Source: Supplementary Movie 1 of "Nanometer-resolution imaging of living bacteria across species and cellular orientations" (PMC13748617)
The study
The authors compare glass coatings for holding live bacteria still enough for AFM, in which a fine tip on a cantilever scans the cell surface. One coating is glutaraldehyde linked to the glass, which can bond to amines on the bacterial surface. An inverted optical microscope is used to locate cells during AFM.

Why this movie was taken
It belongs to the part on access to the poles of rod-shaped bacteria, which a tip coming from above cannot normally reach. The cells are rough Escherichia coli MG1655 (lacking O-antigen). For pole imaging, cells were incubated for 50 min on glutaraldehyde-coated glass, washed and kept in minimal medium; this movie's own conditions are not stated separately. It is a single optical-microscope view, apparently bright field, with no fluorescent marker evident. An AFM cantilever is moved vertically, as is typical for imaging. The growth phase, time interval and scale are not given; no clock or scale bar is visible in the frames supplied.

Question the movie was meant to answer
What, if anything, happens to a surface-attached cell when the AFM cantilever tip is brought to it?

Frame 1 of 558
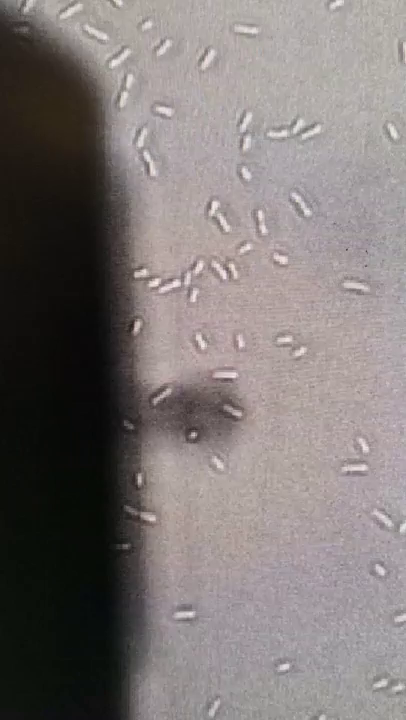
These are living *E. coli* MG1655, rods whose stiff peptidoglycan wall, held under turgor, keeps a straight cylinder with two rounded poles. The outer membrane carries lipopolysaccharide, and because this rough strain lacks O-antigen, the surface amines of proteins and lipids are probably easier for the glass-bound glutaraldehyde to reach. Each covalent bond pins a patch of envelope. A rod lying on its side has a long contact line and can form many bonds, whereas a rod held by one pole has only a small footprint, so the rest of its body could pivot. The experiment asks whether such anchoring withstands the cantilever tip, and whether a pole can be presented to it.

Most cells now lie flat, seen as short rods in scattered orientations, and a few sit end to end, perhaps sisters still joined or recently divided. One cell within the diffuse shadow shows a compact, round outline instead. It is probably a rod standing on one pole and viewed end-on, though a very short or rounded cell would look similar. The shadow around it is probably the cantilever's tip region, blurred because it is above the cells' focal plane. A single frame cannot show whether contact has begun or how firmly any cell is held.

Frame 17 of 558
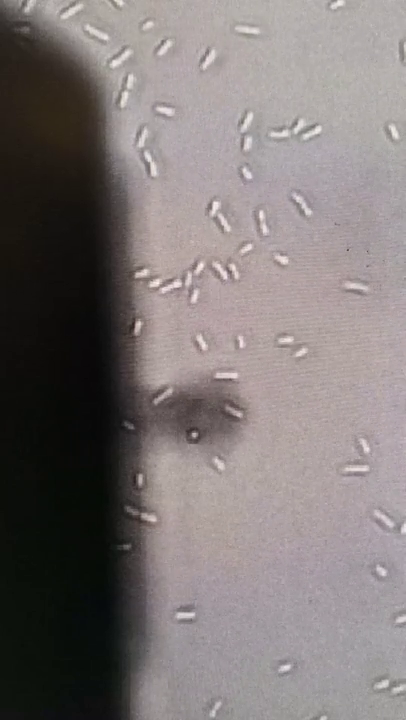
The attached population stays put over this interval: every rod I can follow keeps its place and angle relative to its neighbours, with no swimming, pivoting or detachment. Thermal motion alone would make a micrometre-sized cell held at a single point jitter or swivel, so each flat rod is probably fixed through several bonds along its side. The time step is unknown and probably short, so this says nothing about growth.

The round cell beneath the shadow also keeps its compact outline and does not tip over to show a long side. If it is a rod standing on one pole, that small polar footprint is holding it upright against thermal agitation, probably through more than one bond. A truly short or rounded cell would look just as steady, so the ambiguity remains. The shadow is still diffuse and no cell beneath it responds, so there is no sign yet of the tip loading a cell.

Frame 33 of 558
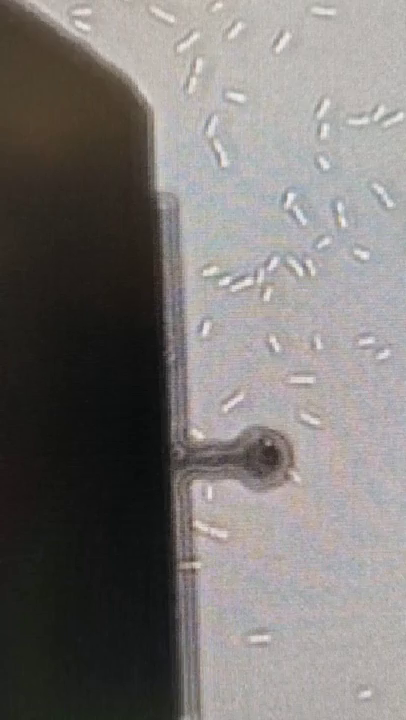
The round cell now lies under the end of the cantilever, still upright-looking and at its original attachment site. The approach itself is not shown: the record is blank between the two views, and when it resumes the cantilever's neck and round end are sharp while the cells are still in focus. The probe has therefore been brought close to the bacterial plane. The field is slightly shifted and enlarged, but the rods keep their spacing and angles to one another, so this is a change of view, not cell movement.

Judged by its neighbours, the round cell should sit just beside the dark tip, and a small, round bright spot lies there. It is the same cell, seen through the lever. The short rod at the cantilever's edge also holds its place. Whatever flow or contact the approach produced has not dislodged any visible cell, consistent with firm envelope anchoring. Whether the tip is touching is not yet shown; a push on an upright rod's free pole would act as a lever on its small footprint.

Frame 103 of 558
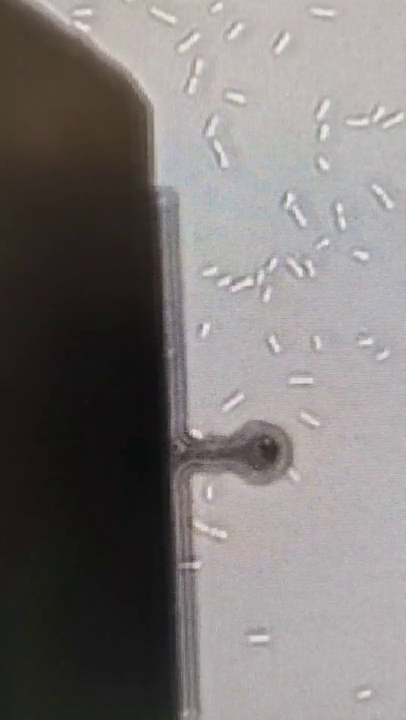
The round cell keeps its attachment site and its round, end-on outline while the probe sweeps back and forth across it. The sweep is regular: the tip runs toward the short rod at the lever's rounded end, back past the cell, and out again, over the same range and taking about 30 frames per cycle. That is how a tip scans lines for imaging, so the cell is probably being scanned; the small jumps and pauses probably come from the way the picture refreshes. The bright spot appears on one side of the dark tip, then on the other, but stays fixed relative to the flat rods, so it is the cell and not a feature of the tip.

Flat rods that pass under the cantilever's edge reappear in the same places and at the same angles. For the upright-looking cell, either the tip passes above its free pole or touches it so lightly that the polar bonds and stiff wall hold or spring back. No lasting tilt is visible so far.

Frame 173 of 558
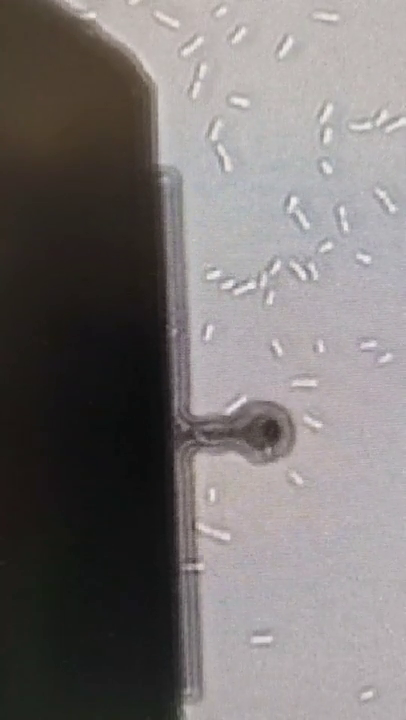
The round cell gives its first lasting response: after one sweep of the tip it no longer sits where it did. Early in the interval it is still at its original site. The tip then passes over it toward the short rod at the lever's rounded end, and when the cell is uncovered its bright spot has moved in the direction of that sweep, by about a quarter of a typical flat rod's length. It stays there through the following sweeps. The shift shows with the tip at either end of its travel, so it is not a different view through the lever.

None of the flat rods I followed moved, which makes contact with the tip the likely cause. A rod standing on one pole is the tallest object here, so the tip would meet its free pole first. The visible pole could move because the rod now leans over its anchored pole, or because the footprint slid; leaning is more likely, since the cell remains held. Its spot is still compact, so no long side is exposed. The neighbouring rods, low and bonded along their length, come out from under the lever unmoved.

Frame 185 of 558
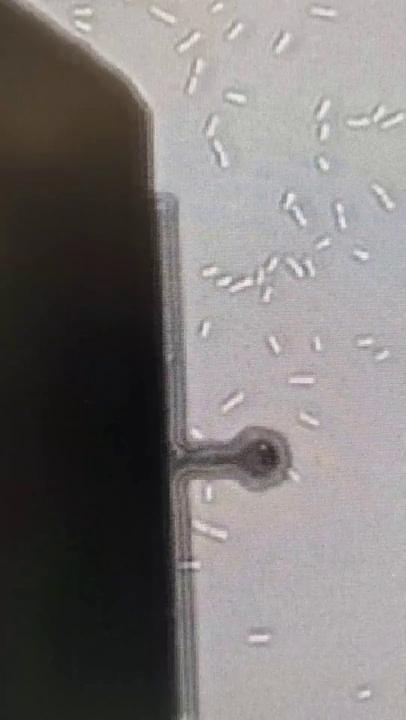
The displaced round cell holds its new position through one more sweep of the tip, this time in a single direction toward the short rod. Its bright spot begins on one side of the dark tip, disappears as the tip covers it, and begins to re-emerge on the opposite side at the same distance from the surrounding flat rods. The cell did not travel with the tip. It also reappears compact: a rod that had fallen flat should now show its long side.

The push seen earlier therefore did not free it. Its polar bonds probably still hold, with the rod settled at a slight lean or a slightly shifted footprint. At this lean the tip may now clear it or press only lightly; a brief elastic rock while it was hidden remains possible, since a bonded polar cap could flex and recover. The rods uncovered beside the lever's neck, and the one partly under its rounded end, keep their places and angles.

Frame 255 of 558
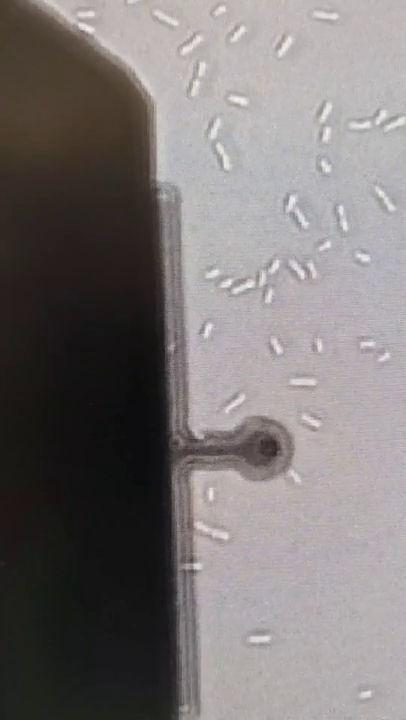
The round cell stays at its displaced position while the tip sweeps across it several more times, and by the end the tip is passing directly over it. Its bright spot reappears on opposite sides of the dark tip, always close to the same place relative to the short rod beside the lever's rounded end, and it remains compact. These passes therefore produce no further lasting displacement.

The spot finally disappears where that position places the cell, beneath the tip, so it is hidden rather than detached. The sweeps have kept the same rhythm and range, so the tip is still scanning rather than being centred on the cell. Repeated scanning without further movement suggests that the polar bonds and stiff, turgid wall can carry what the tip now applies, or that the leaning cell presents a lower free pole that the tip only grazes. The flat rods also keep their places and angles.

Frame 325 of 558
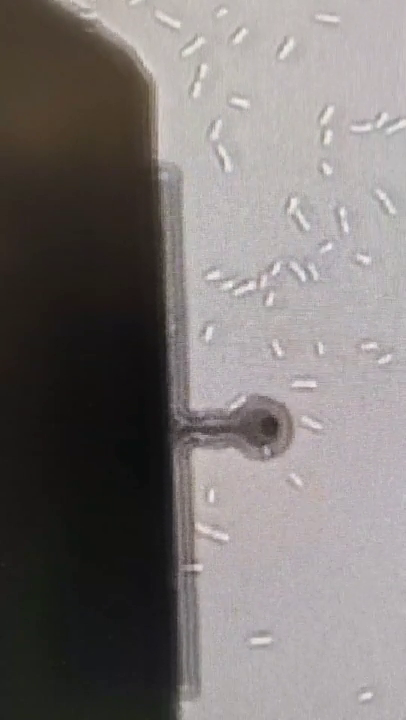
The round cell remains held near its displaced site through further regular sweeps, but its outline is beginning to lengthen. It is uncovered on either side of the tip in turn, always in nearly the same place relative to the short rod near the lever's rounded end. Early in the interval the spot is almost round; in the later passes it is somewhat longer along the direction of the sweep than across it.

A rod that leans farther shows more of its side, so this could be a small increase in tilt as each pass nudges the free pole while the other pole stays bonded. The effect is modest, and the lever's edge may add to it. The cell is not dragged along: any sliding of its footprint is too small to see. The neighbouring flat rods do not move, so the change belongs to the one cell that stands high enough to be pushed.

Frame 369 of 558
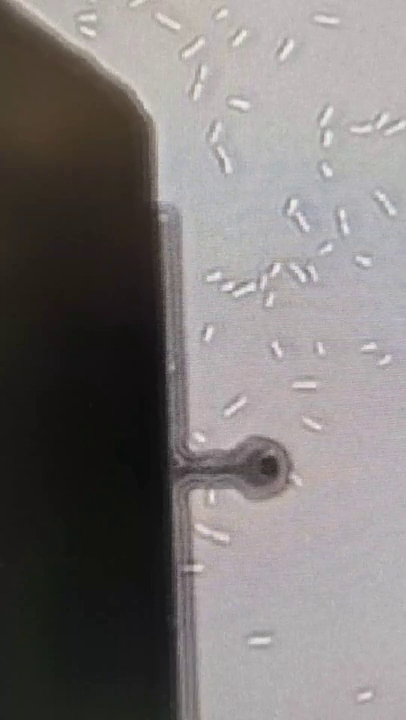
The round cell is pushed again, and its rod shape begins to show. In the middle of the interval the spot is bright and still near its displaced site, though clearly longer along the sweep than across it. The tip then crosses it toward the short rod at the lever's rounded end. When it is next uncovered, the spot has moved sideways, toward the lever's free end, and has become a dimmer mark stretched across the sweep.

A standing rod guides light along its length and looks like a bright point; once it leans, that point should fade and part of the side appears. The simplest reading is that the tip has swung the free pole around the anchored one, tilting the cell farther and in a new direction. Because the mark stays within a fraction of a rod length of its old site, the bond to the glass has not been lost altogether. The flat rods, including the one beside the lever's neck, are unmoved and unrotated, so contact affects only the cell standing on its pole.

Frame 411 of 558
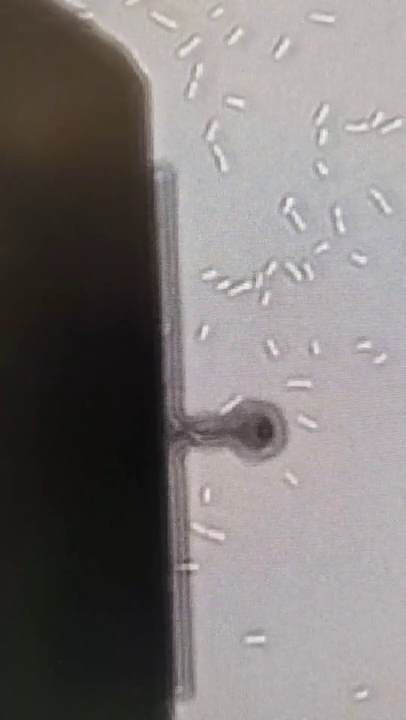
The cell stays tilted and out of its upright pose while the tip sweeps across it three times. Its bright point does not return to the earlier place; only a faint, poorly outlined light patch shows beside the tip in the middle of the interval. At the end, as the tip draws away from the short rod at the lever's rounded end, a faint oblique streak comes into view through the lever's rim, on the side toward the lever's free end.

Loss of the bright point and appearance of a streak are what a leaning rod should give: light is no longer guided straight up its length, and some of its side is exposed. The cell is therefore probably being tipped over rather than removed, since the streak lies within half a rod length of its original site. How much is attached cannot be seen. The short rod is fully exposed at the same place and angle, and neither the cell beside the neck nor the longer rod at the lever's edge swivels. Their long, low contact with the glass withstands passes that tilt the pole-attached cell.

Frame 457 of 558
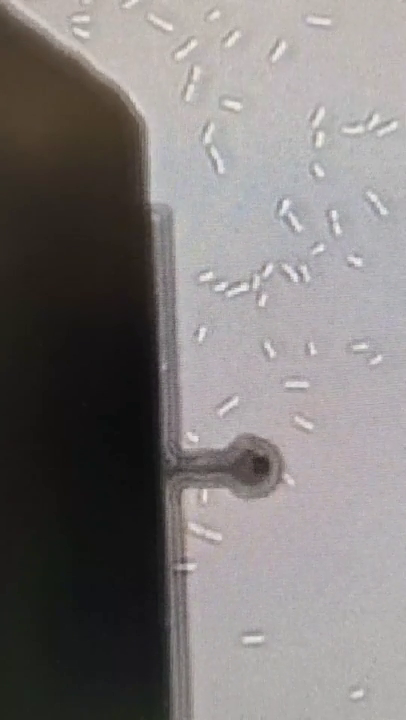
The cell now shows that it is a rod: it lies or leans obliquely as an elongated streak about twice as long as wide, where earlier it was a round point. The same streak is seen as the tip moves away, on the other side of the tip after the next sweep, and again on the following one, with its centre displaced toward the lever's free end. It keeps nearly the same slant, so this is a lasting change of posture and not a flicker or an edge of the probe.

Its visible length matches only the shortest flat rods and is about half that of a typical one. Either it is still propped on its anchored pole and foreshortened, or part of it is hidden by the tip. The scanning tip has therefore overcome the upright posture, while at least some bonds still tether the cell near its original site.

At the end the tip has swept past toward the short rod, where the cell should be uncovered, yet only a faint trace is visible. It may be moving or tilted into a low-contrast pose. Flat rods and the cell beneath the neck remain unmoved.

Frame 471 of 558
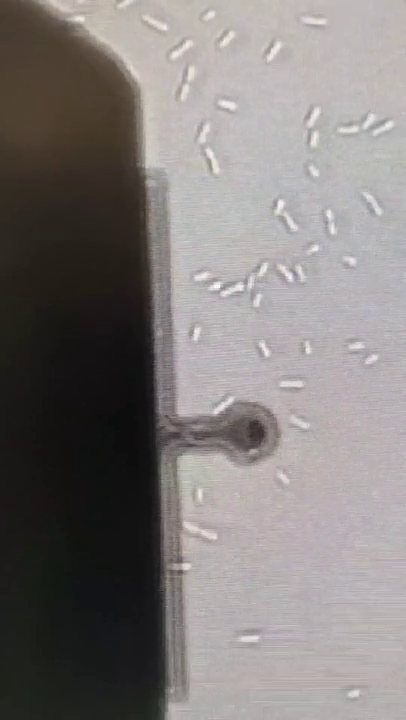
The tethered rod has been swung to the other side. The tip makes one sweep away from the short rod at the lever's rounded end, and as it uncovers the cell a short oblique bar appears within and then behind the dark tip. Compared with the earlier streak, the bar's centre lies toward the lever's neck, by about a third of a typical flat rod's length, and at first it slants the opposite way. It then shortens into a more compact mark as the tip moves on.

The rod has probably pivoted about its bonded pole while it was under or beside the tip, with the free end falling to a new side. A freed cell should have been carried along the sweep or washed out of view; this one stays close to its original site, so the pole is probably still held by some bonds. The tip may also shape the bar's outline while it partly covers the cell. The neighbouring short rod is uncovered unturned, and the rod reached by the neck does not swivel.

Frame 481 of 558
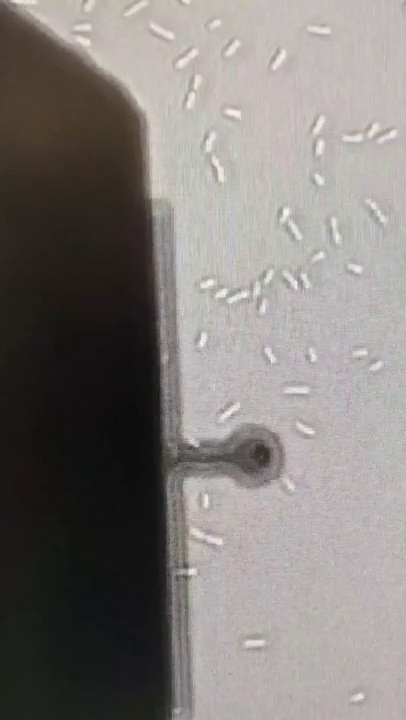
The rod holds its new posture, with its visible part nearer the lever's neck than before, while the tip draws off and then returns over it in the course of a regular sweep. At its clearest it is a bright, short bar at the tip's rear edge, wider than the round point it began as, but more compact than the long oblique streak. It is probably still leaning on its anchored pole, more upright again than when the streak was exposed. Recovery of this kind would fit elastic polar bonds or a bent, flexible attachment, though a change in which way it leans would look similar.

As the tip comes back, the bar shrinks against the dark tip, and by the end the tip covers it; a faint lighter point may be the cell showing through. The cell was not pushed ahead of the tip. The flat rod beside the lever is partly covered, then exposed at the same angle, and the second cell under the neck begins to emerge in place.

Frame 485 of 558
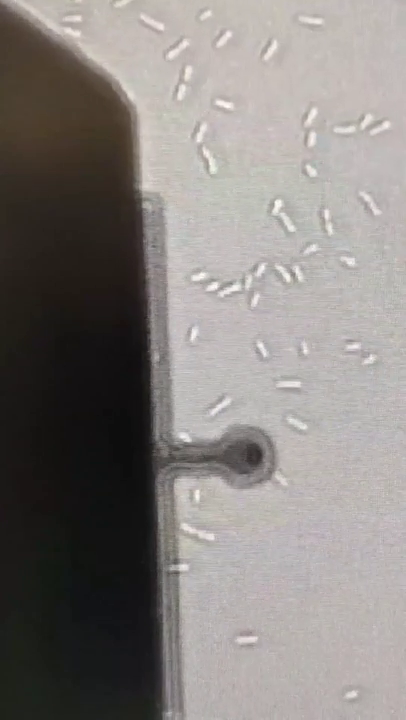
The pole-attached rod is hidden beneath the tip in this short interval, so its posture cannot be judged. The tip continues its sweep toward the short rod at the lever's rounded end, moving by less than a cell width before the picture appears to hold. Similar holds occur throughout the scanning and probably come from the picture's refresh, so this one is not evidence of a sustained push onto the cell.

The rod has already been tilted, so a tip crossing it here would press on its side or free end more than straight down its axis, loading the few polar bonds sideways. No such response can be seen while the lever covers it. The short rod does not swivel, and the second cell beside the neck is uncovered in place as a compact spot.

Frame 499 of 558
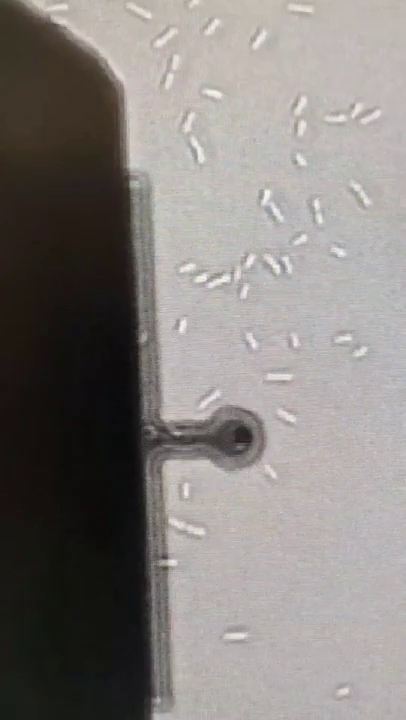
The tilted rod is uncovered on both sides of the tip and has not been carried away. With the tip at the short-rod end of its sweep, a broad, slightly slanted mark shows beside it; after the tip crosses back, a low, flattened mark emerges from its trailing edge. In both views the cell is wider across the sweep than it was as a round point, so part of its side is still exposed and it has not returned to its original upright pose.

Both marks lie within a fraction of a rod length of the original site. The rod is probably held by its polar cap and nudged by each pass, leaning one way and then another, while its wall keeps it straight. The second cell shows through the neck in place, and the flat rods do not pivot, so their many side bonds still outmatch whatever the tip applies to them.

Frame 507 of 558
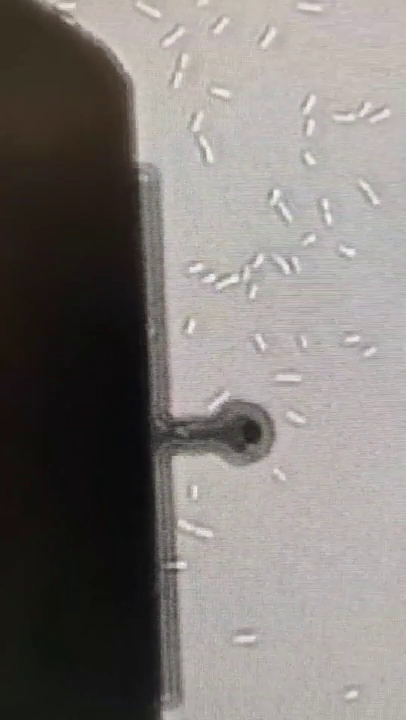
The rod stays tethered at its displaced site and still shows a short, slanted bar rather than a round point. As the tip draws away, the bar is bright and distinct near the lever's rim, about half again as long as the original spot was wide. It is close to where it was on the previous pass, so this sweep has not moved it further.

At the end the tip starts back and the bar loses contrast, with a dark patch beside it. The cell is still there as a faint light mark. The same dark patch and dimming have appeared on earlier sweeps when the tip reached this point, so they come from partial covering and the cell's dark outline, and need no tilting or detachment at this moment. The rod at the lever's edge is partly covered, then uncovered unturned, and the cell under the neck stays in place.

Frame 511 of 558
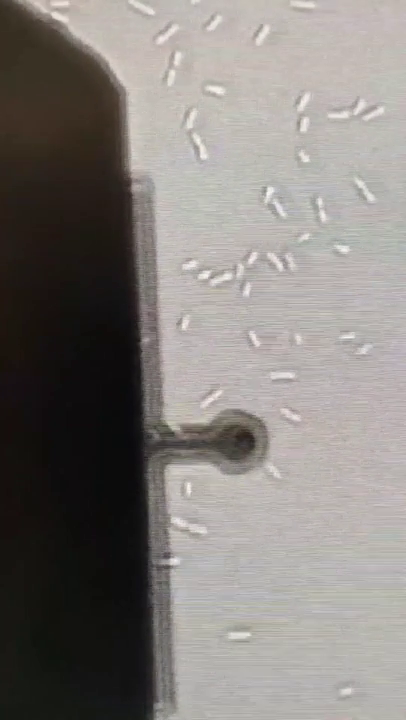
The tethered rod is being covered by the tip as the sweep crosses it toward the short rod at the lever's rounded end. It first remains faintly visible beside the tip at its usual place, with its dark edge next to it; then, after one jump in the displayed tip position, its site lies under the tip and it can no longer be seen. Nothing here indicates that it has detached.

Its posture while the tip crosses it is hidden. A leaning rod should be loaded sideways at this point, with its polar bonds as the hinge, so any rocking would happen out of sight. The second cell emerges from under the neck in place, and the rod at the lever's edge is freed unturned.

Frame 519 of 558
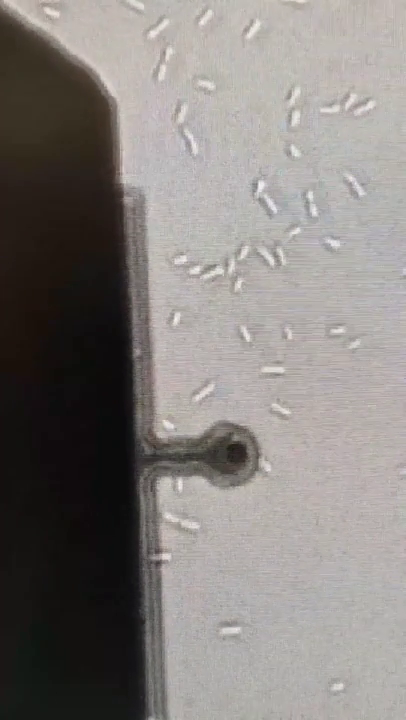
The rod is uncovered again near its displaced site, still bonded to the glass. As the tip moves off toward the short rod at the lever's rounded end, a small light mark appears at its trailing edge and does not follow the tip. The mark is more compact than the broad, slanted one seen here on the previous sweep at the same tip position.

The rod has probably been nudged back toward a steeper pose, or now leans along the line of sight that the tip hides. Either way, its posture changes from sweep to sweep while its place hardly does, as expected of a rod hinged at one bonded pole. The mark is faint, so the size of the change is uncertain. The cell beside the neck is uncovered in place, and the short rod, partly under the lever's rim, has not been pushed along.

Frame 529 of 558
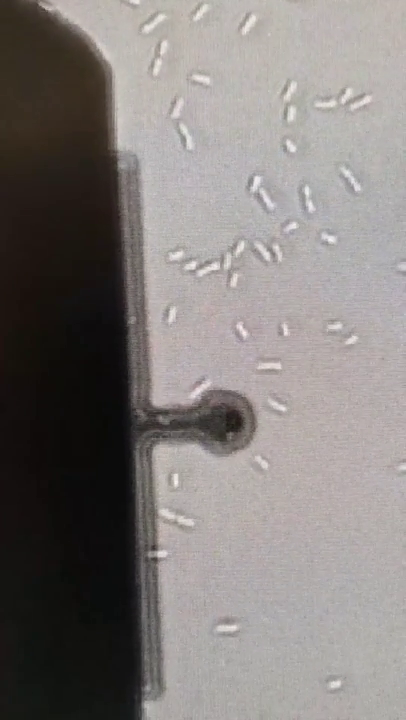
The tethered rod is covered by the tip on its way back and then uncovered on the opposite side, still in nearly the same place. As the tip moves off the short rod at the lever's rounded end it hides the cell, and then a distinct, fairly compact spot appears at its trailing edge. The spot keeps its place as the tip moves farther, so it belongs to the surface and not to the probe. Its small offset from the mark seen on the other side of the tip is within what different tip positions produce, so it shows no clear slide of the cell.

The rod therefore survives another pass without being torn from the glass. Its bonded pole holds while the free part probably gives way and settles again. The second cell passes under the neck and shows through unmoved, and the short rod is freed unturned.

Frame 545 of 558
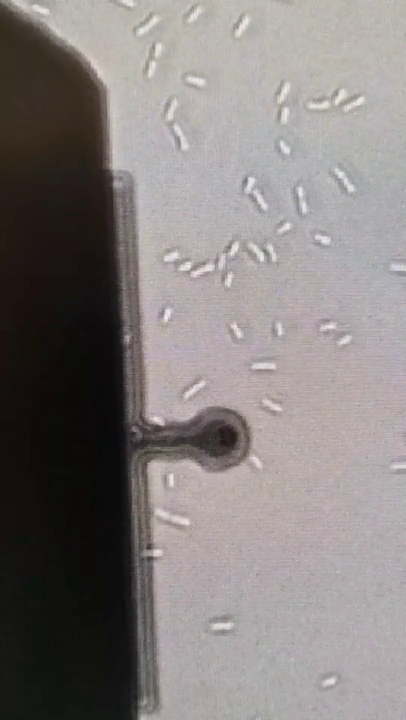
The rod's slanted side is exposed again as the tip draws off: the cell is a bright, oblique bar about twice as long as wide, more clearly elongated than on the preceding view. It stays close to the same site on the way out and on the way back, and its centre lies toward the lever's neck compared with where the round point stood at first.

The round, end-on cell is therefore now a leaning rod. It is shorter than a typical flat rod, so it is probably still propped on its bonded pole rather than lying fully down, although the tip hides part of the scene. By the end of the interval the returning tip covers it again.

The second cell emerges from under the neck in place, and the rod beside the lever is freed unturned. The same scanning that tilts the pole-attached cell leaves side-attached cells in place, as expected if resistance grows with contact length and falls with the height of the lever arm.

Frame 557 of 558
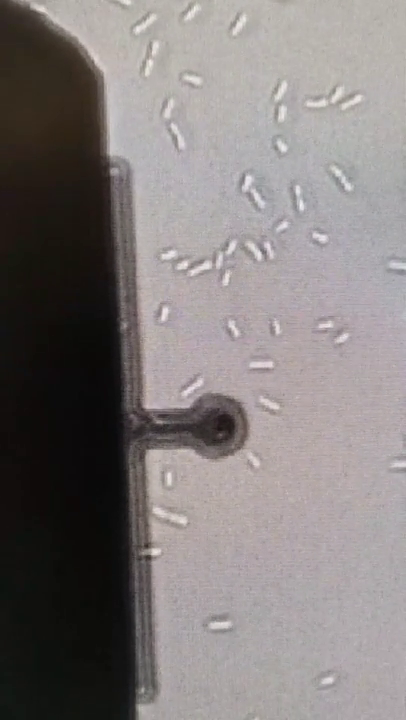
The rod is still held near its displaced site as the movie closes, but it has not returned to its original position. The tip sweeps over it toward the short rod, where only a faint mark shows at its trailing edge, then crosses back, and a small light point appears beside and partly within the dark tip. That point lies where the cell was uncovered on the preceding sweeps at this tip position, so it is most likely the cell. Its posture cannot be judged from so small a mark.

The short rod is partly covered, then freed unturned, while the second cell is exposed in place before the neck covers it again. Over the movie, scanning first shifted the round cell, then tipped it to show an elongated side, and then swung it to another side, without carrying it away. The upright posture yielded, while some attachment to the glass lasted. The tip's force is not reported, so the strength of the polar bonds cannot be given.

